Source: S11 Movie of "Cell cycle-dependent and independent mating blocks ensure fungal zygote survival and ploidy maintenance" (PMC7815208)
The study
The authors film fission yeast (Schizosaccharomyces pombe) mating under nitrogen starvation and use mutants to ask how zygotes, formed when two haploid gametes fuse, control further mating behaviour and the cell cycle. Mei3 and Mei2 are regulators of meiosis.

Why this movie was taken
To compare mating mixtures of cells lacking both mei3 and mei2 (top row, control) with the same double mutant also carrying the G1 cyclin Puc1 under the mei3 promoter, which is active only in zygotes (bottom row). Left: DIC. Right: eGFP-Pcn1, a DNA replication fork component, shown in inverted grey (dark = signal); it is uniform in the nucleus outside S-phase and forms foci during DNA replication. Coloured outlines or arrowheads, if present, are the authors' annotations. Wide-field microscopy of cells on nitrogen-free agarose pads. The printed clock runs from 00:00 to 20:40 h:min over 125 frames, so about 10 min per frame. Scale bar 5 µm.

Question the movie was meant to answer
Does expressing Puc1 in zygotes change their cell cycle state, growth, mating behaviour or survival compared with the control?

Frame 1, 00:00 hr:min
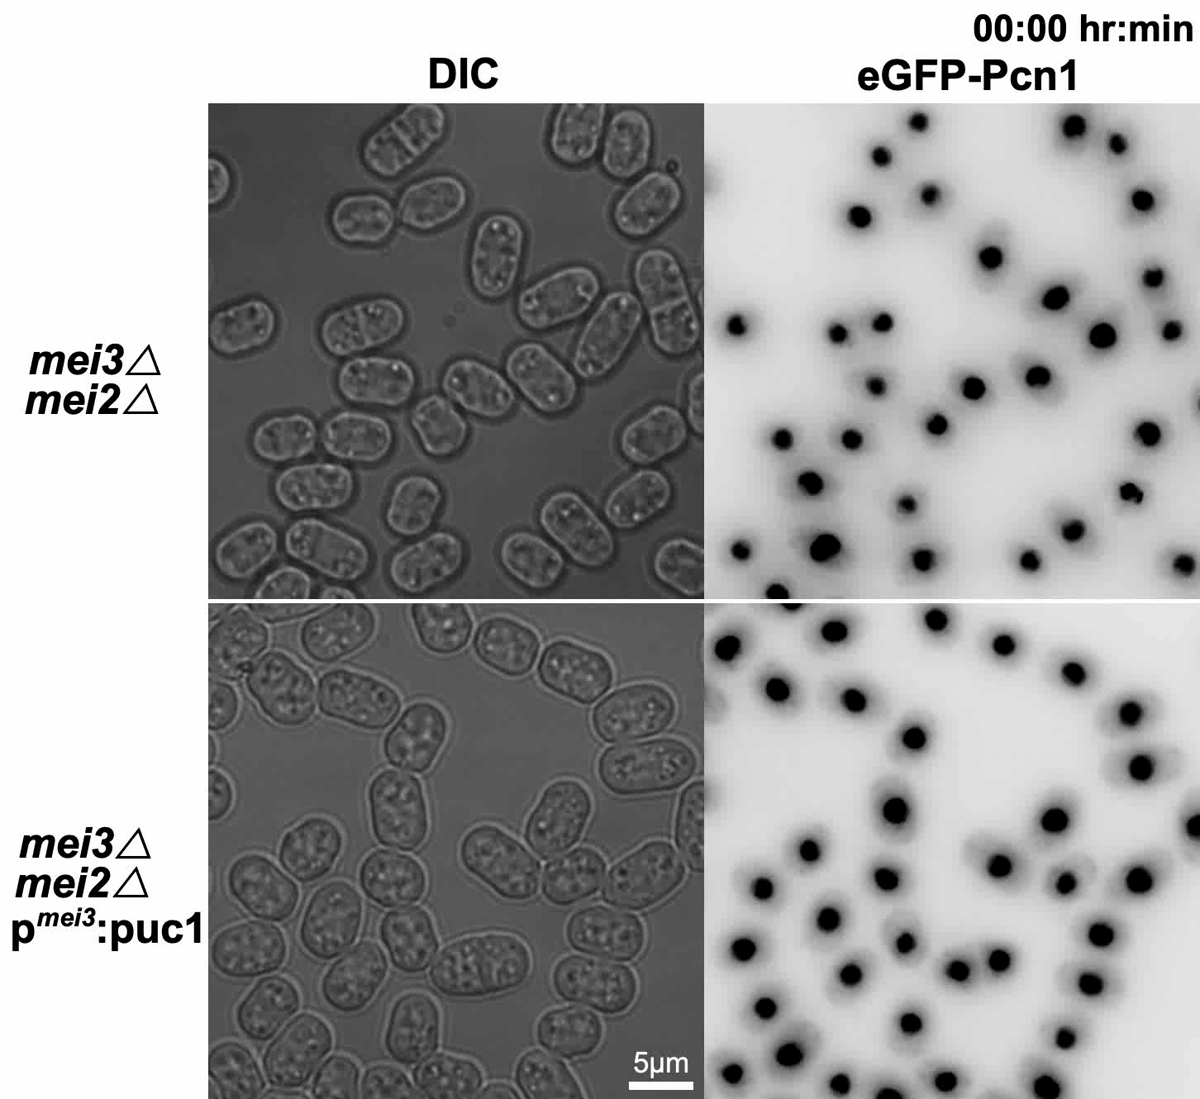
These are haploid fission yeast gametes that starvation is pushing out of the division cycle and into mating. In wild type, nitrogen loss arrests cells in G1, and P and M partners exchange pheromones, grow toward each other and fuse. Fusion combines factors from both partners to switch on mei3 in the zygote only; Mei3 releases Mei2 from inhibition by the kinase Pat1, committing the zygote to meiosis. Both strains here lack mei3 and mei2, so their zygotes cannot take that route. The lower strain uses the mei3 promoter to make the G1 cyclin Puc1 after fusion, testing whether G1-CDK activity alone can drive a zygote into S-phase and change its growth, mating or survival.

At present both populations are still unfused: the cells are short and rounded, most have a single nucleus, and none shows a mating projection or fused, two-nucleus zygote shape. A few are finishing a last division, with a septum between two nuclei, as starved cells typically do while becoming small. Pcn1 fills most nuclei evenly, consistent with cells outside S-phase, though the dark display could hide weak foci; one control nucleus looks lumpy and may be replicating. The lower promoter should still be silent, so the strains should differ only once zygotes form.

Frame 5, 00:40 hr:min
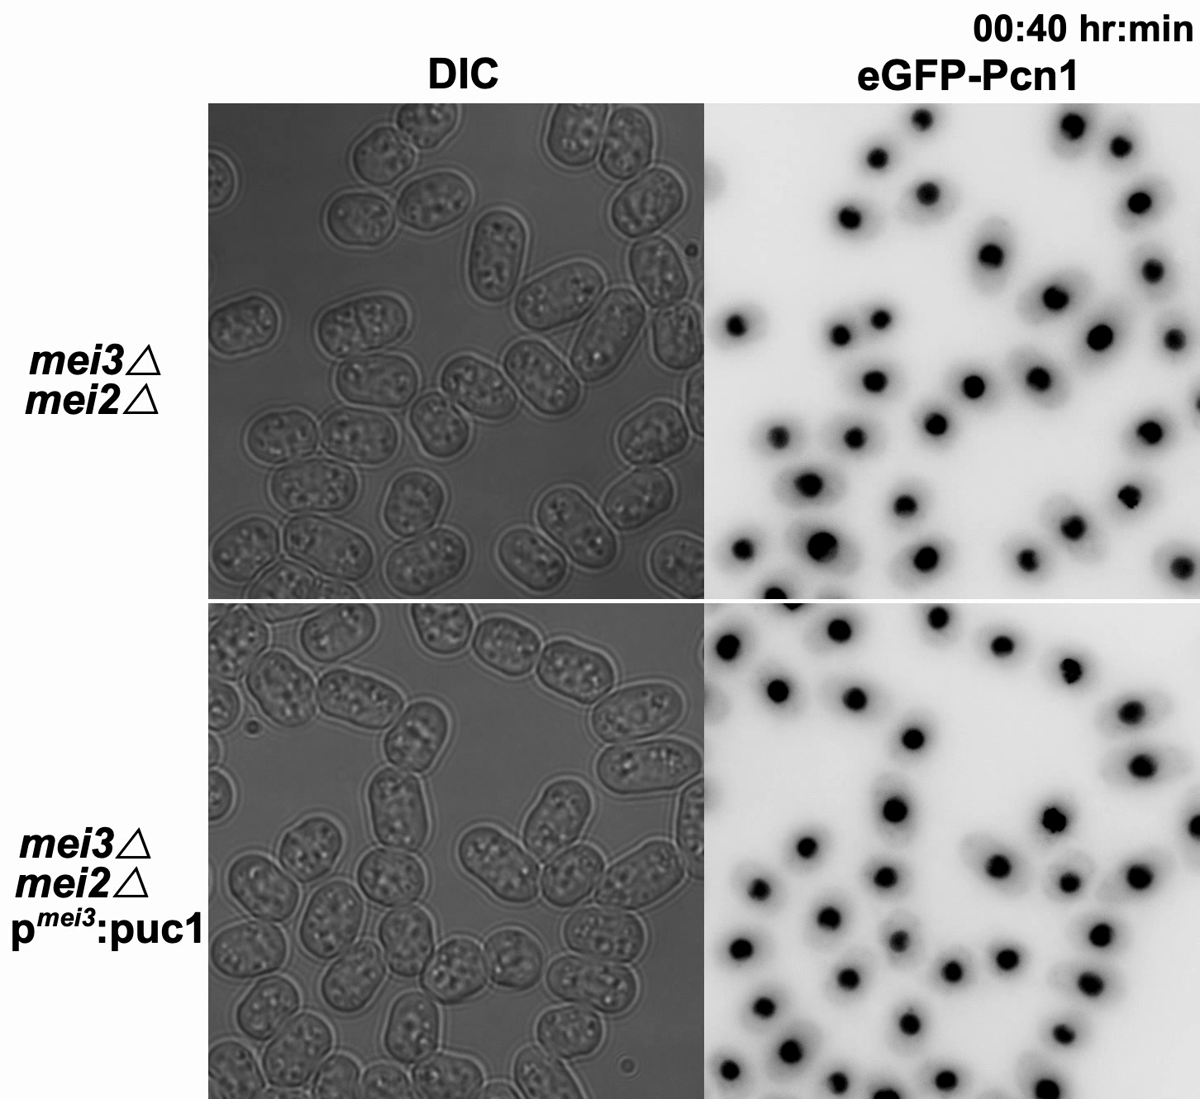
Both populations are still finishing their last mitotic divisions before mating. Three of the septated cells seen earlier, two controls and one in the *puc1* strain, have now split into short, rounded daughters with one nucleus each. In fission yeast, glucanases digest the middle of the septum and turgor then pushes the new ends outward, which fits the quick parting of the *puc1* pair, within the first 10–20 min. Another septated control cell has yet to separate. Dividing with little growth in between leaves starved cells small, and most probably then wait in G1, where they can respond to pheromone.

Pcn1 remains even in most nuclei. The lumpy control nucleus is still irregular, and one or two nuclei in the *puc1* strain now look uneven, perhaps from leftover S-phase, though a small focus change could also cause this. No cell has grown a projection or fused, so these patterns cannot be credited to zygotic Puc1.

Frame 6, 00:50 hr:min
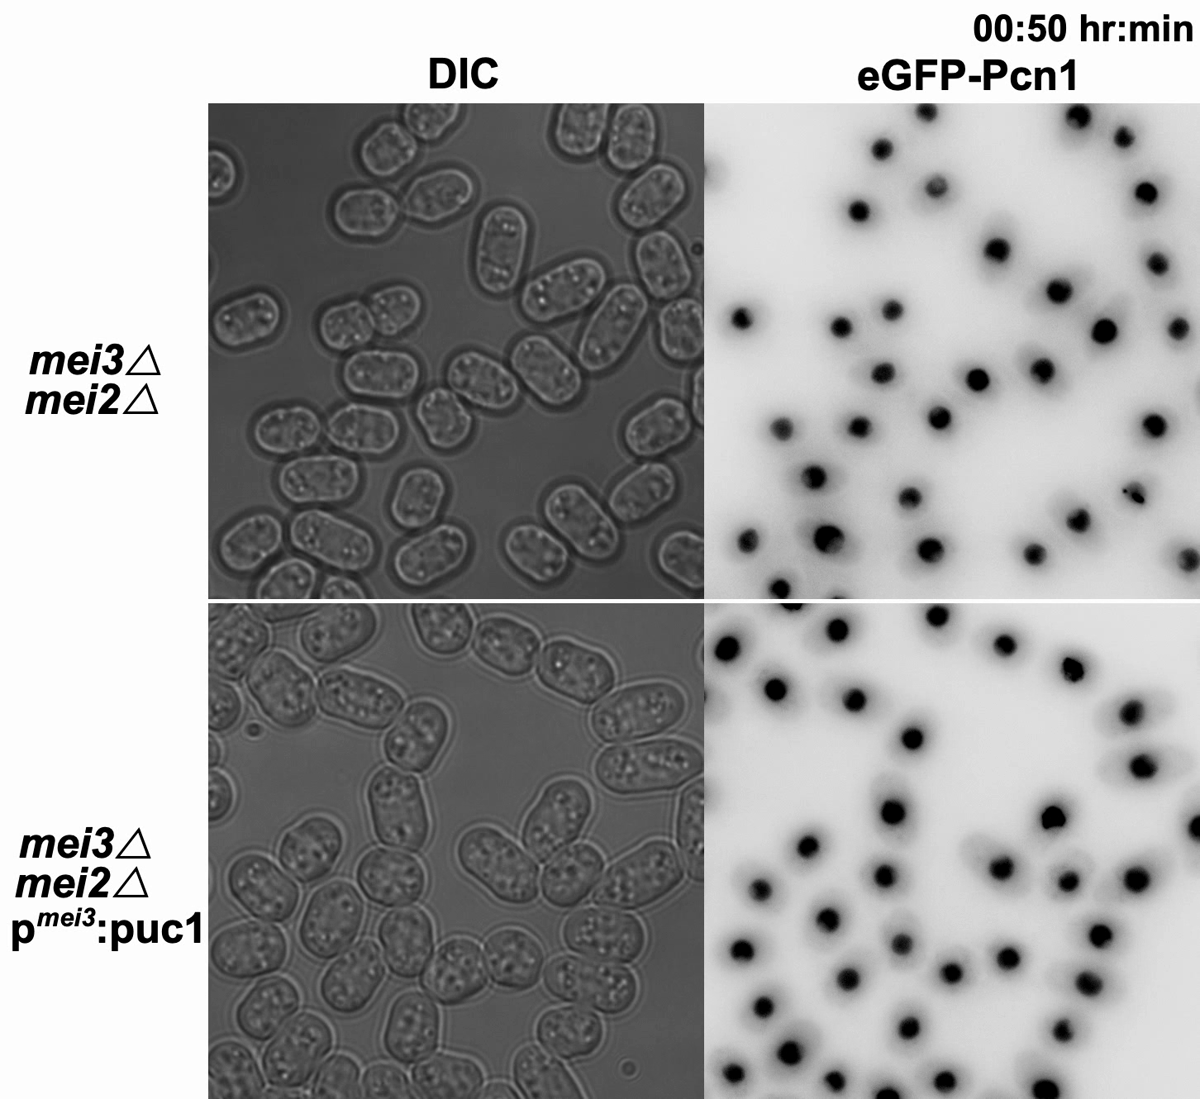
The last control cell that was visibly septated has now separated: its septum has been cleaved and the two daughters have rounded at their new ends, each with one evenly labelled nucleus. They part within one 10-min interval, as expected when turgor bulges the new ends once glucanases have cut the wall between them. These daughters probably join the G1-arrested pool of potential gametes.

The lumpy control nucleus now has a few compact Pcn1 foci over a weaker diffuse signal, which strengthens the case that this unfused cell is replicating DNA. The control focal plane has shifted, so the foci may be clearer rather than new. Its irregular pattern since the start would suggest unusually slow S-phase, perhaps because nutrients are short. Notches at the edge of many other control nuclei are probably the nucleolus, where Pcn1 is sparse, rather than replication. In the *puc1* strain the two uneven nuclei keep their lumpy outline, so they too may be early in S-phase, although the dark display still hides separate foci. Neither strain shows projections or fusion.

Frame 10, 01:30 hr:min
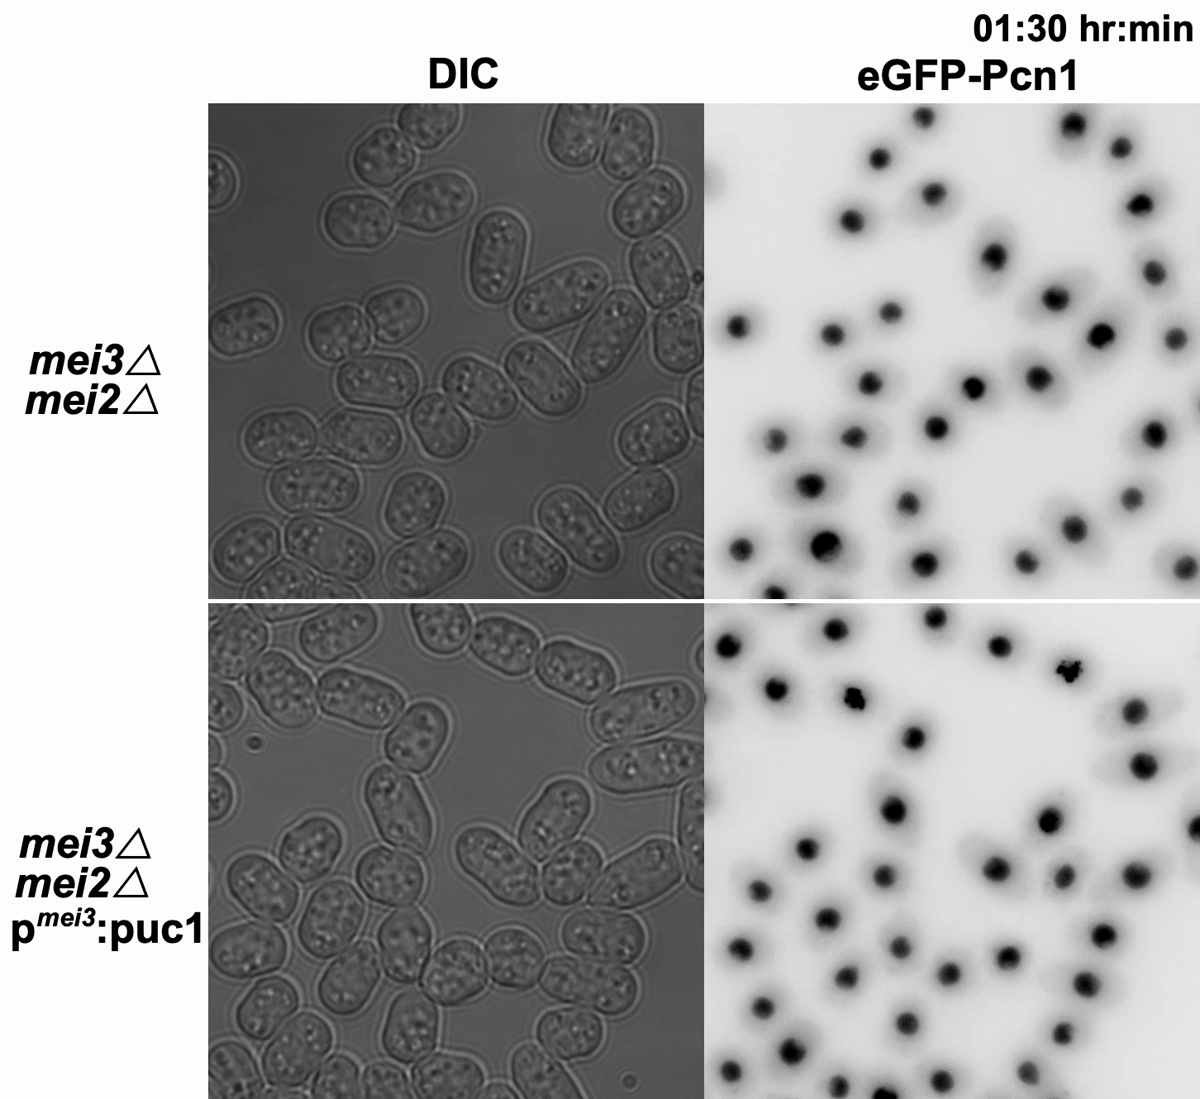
The unfused control cell with Pcn1 foci appears to finish replicating its DNA. Its foci shrink to a single compact spot within 10 min, and Pcn1 is nearly even by 01:10. Neighbouring nuclei do not change in the same way, which favours the end of S-phase over a focus effect. The last spot may be a late-replicating region such as heterochromatin, with Pcn1 returning to the nucleoplasm as the clamps unload.

Three unfused, single-nucleus *puc1*-strain cells are now probably in S-phase, each at its own stage. Two are those whose Pcn1 turned lumpy at 00:30–00:40: one is strongly clustered at 01:20 and evens out except for a dense cap by 01:30, the other is at its most clustered at 01:30. The third turns irregular from about 01:00 and is clustered by 01:30. Starvation has probably not yet stopped every cell before the G1/S transition. Zygotic Puc1 cannot explain this without fusion, and although promoter leakage is conceivable, a control cell replicated too.

One *puc1*-strain cell has become more tapered at one end, perhaps early polarised growth, but no clear mating projection or fusion is visible.

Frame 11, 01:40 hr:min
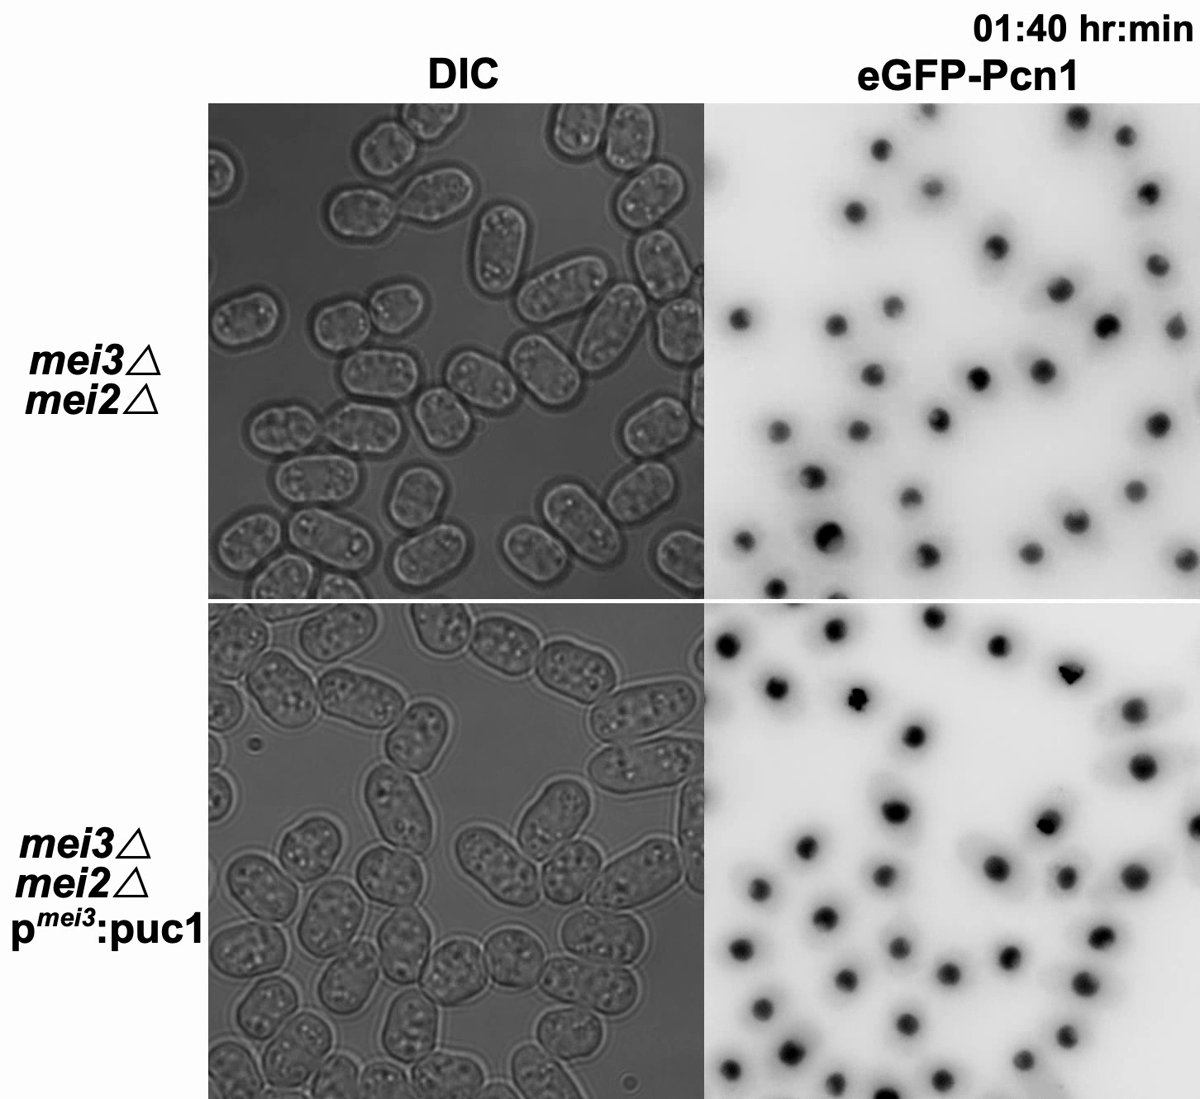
The three unfused *puc1*-strain cells in S-phase are at successive stages. In the first to start, Pcn1 is nearly even apart from one dense spot bulging at the nuclear edge, as expected when only late regions remain to be copied. In the second, several separate lumps have merged into a compact, angular mass within 10 min, while the third stays lumpy with a small protruding focus. Replication foci probably shift as early origins finish and later regions fire, although nuclear rotation could give a similar change. All three cells remain unfused, so zygotic Puc1 is still not the cause.

The control cells show no new replication. Their nuclei look paler and more notched together, which fits the focus shift and clearer nucleoli.

In two touching control pairs, one cell now narrows toward its neighbour. This may be early pheromone-guided growth at the contact site, but the focus change also sharpens outlines, and each cell keeps its own boundary and nucleus.

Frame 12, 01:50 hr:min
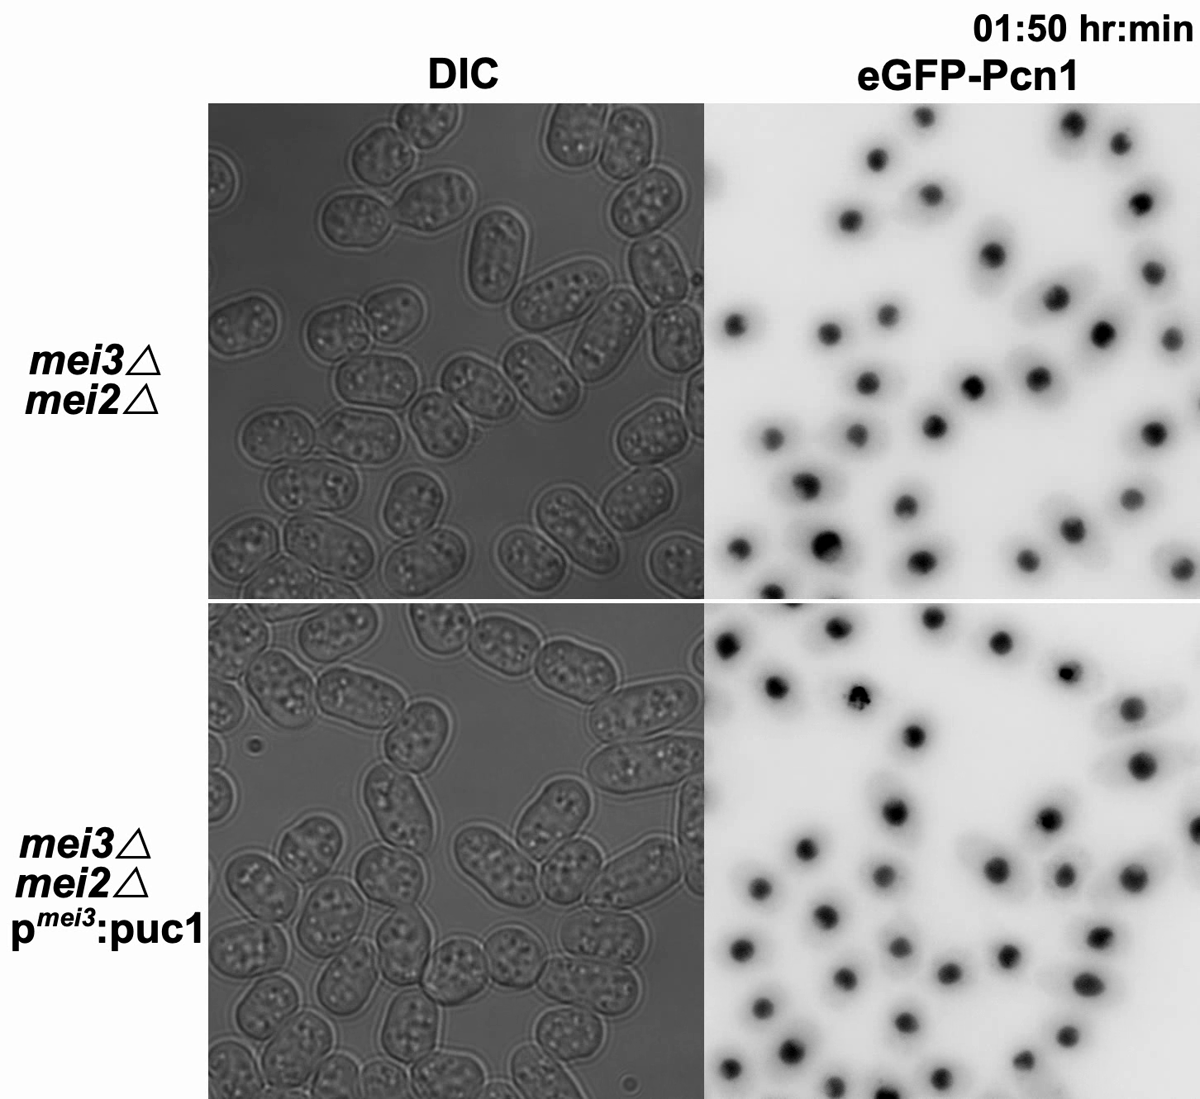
One of the three replicating, unfused *puc1*-strain cells has finished S-phase, a second is near the end and the third is still in the middle. In the first, the edge spot fades and Pcn1 is almost even, so its replication lasted about 80 min. In the second, the angular Pcn1 mass has shrunk within 10 min to a compact spot beside weaker nuclear signal, much as the replicating control cell did before its Pcn1 evened out. In the third, Pcn1 now separates into several distinct foci, consistent with replication at multiple clustered sites. The same sequence in each cell, many foci, then one spot, then even signal, argues for S-phase rather than a focus effect.

Another single-nucleus *puc1*-strain cell now has an enlarged, oval nucleus stretched along the cell's long axis. It may be entering a last mitosis, but a tilt or focus change could look similar until two nuclei appear.

Control nuclei show no new foci; their shared darkening and clearer cytoplasmic haze fit another focus shift. One control partner still tapers toward its neighbour, but the other pair's narrowing is less clear, weakening that earlier suggestion of polarised growth. No fusion is visible.

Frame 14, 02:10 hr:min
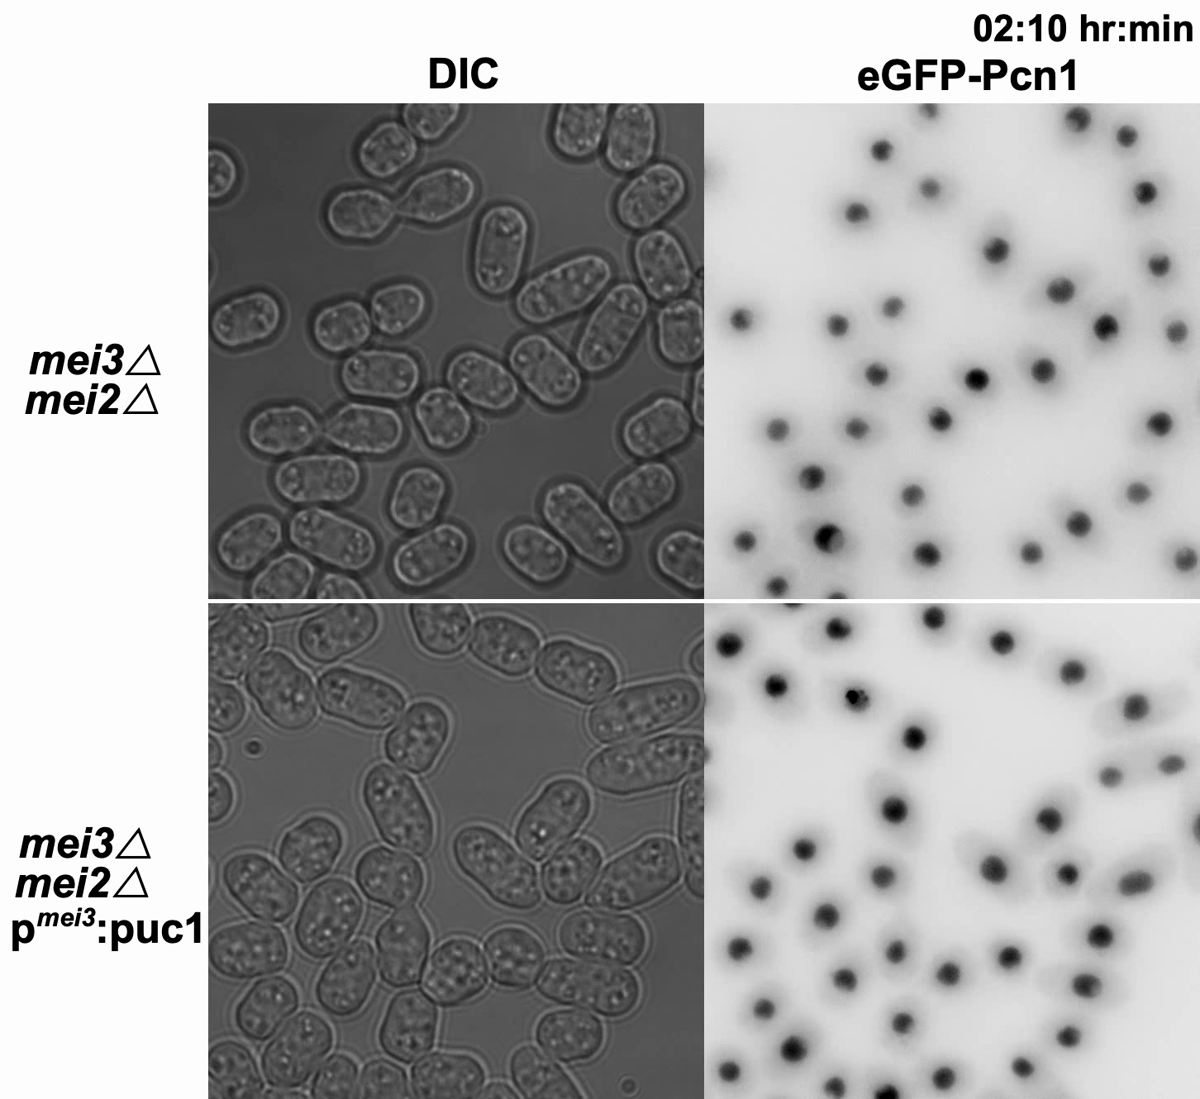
Starved cells are still completing their last mitoses while others begin to polarise toward partners. In the *puc1* strain, a long unfused cell has divided its nucleus: it had one large nucleus at 02:00 and two smaller, well-separated, paler ones at 02:10, fitting rapid spindle elongation that splits Pcn1 between daughters. A second elongated cell has a stretched, nearly two-lobed nucleus and is probably in anaphase. The oval nucleus in a shorter cell nearby remains single, so its shape alone did not mark division.

Of the two replicating *puc1*-strain cells, one has finished S-phase, its last spot giving way to even Pcn1; the other keeps smaller foci and probably nears late S-phase.

One *puc1*-strain cell now narrows into a neck against its neighbour, and both control pairs again show tapering. This revives the idea of pheromone-guided growth, though control focus has shifted again. Partners keep separate nuclei, with no clear fusion, so zygotic Puc1 is not yet being tested.

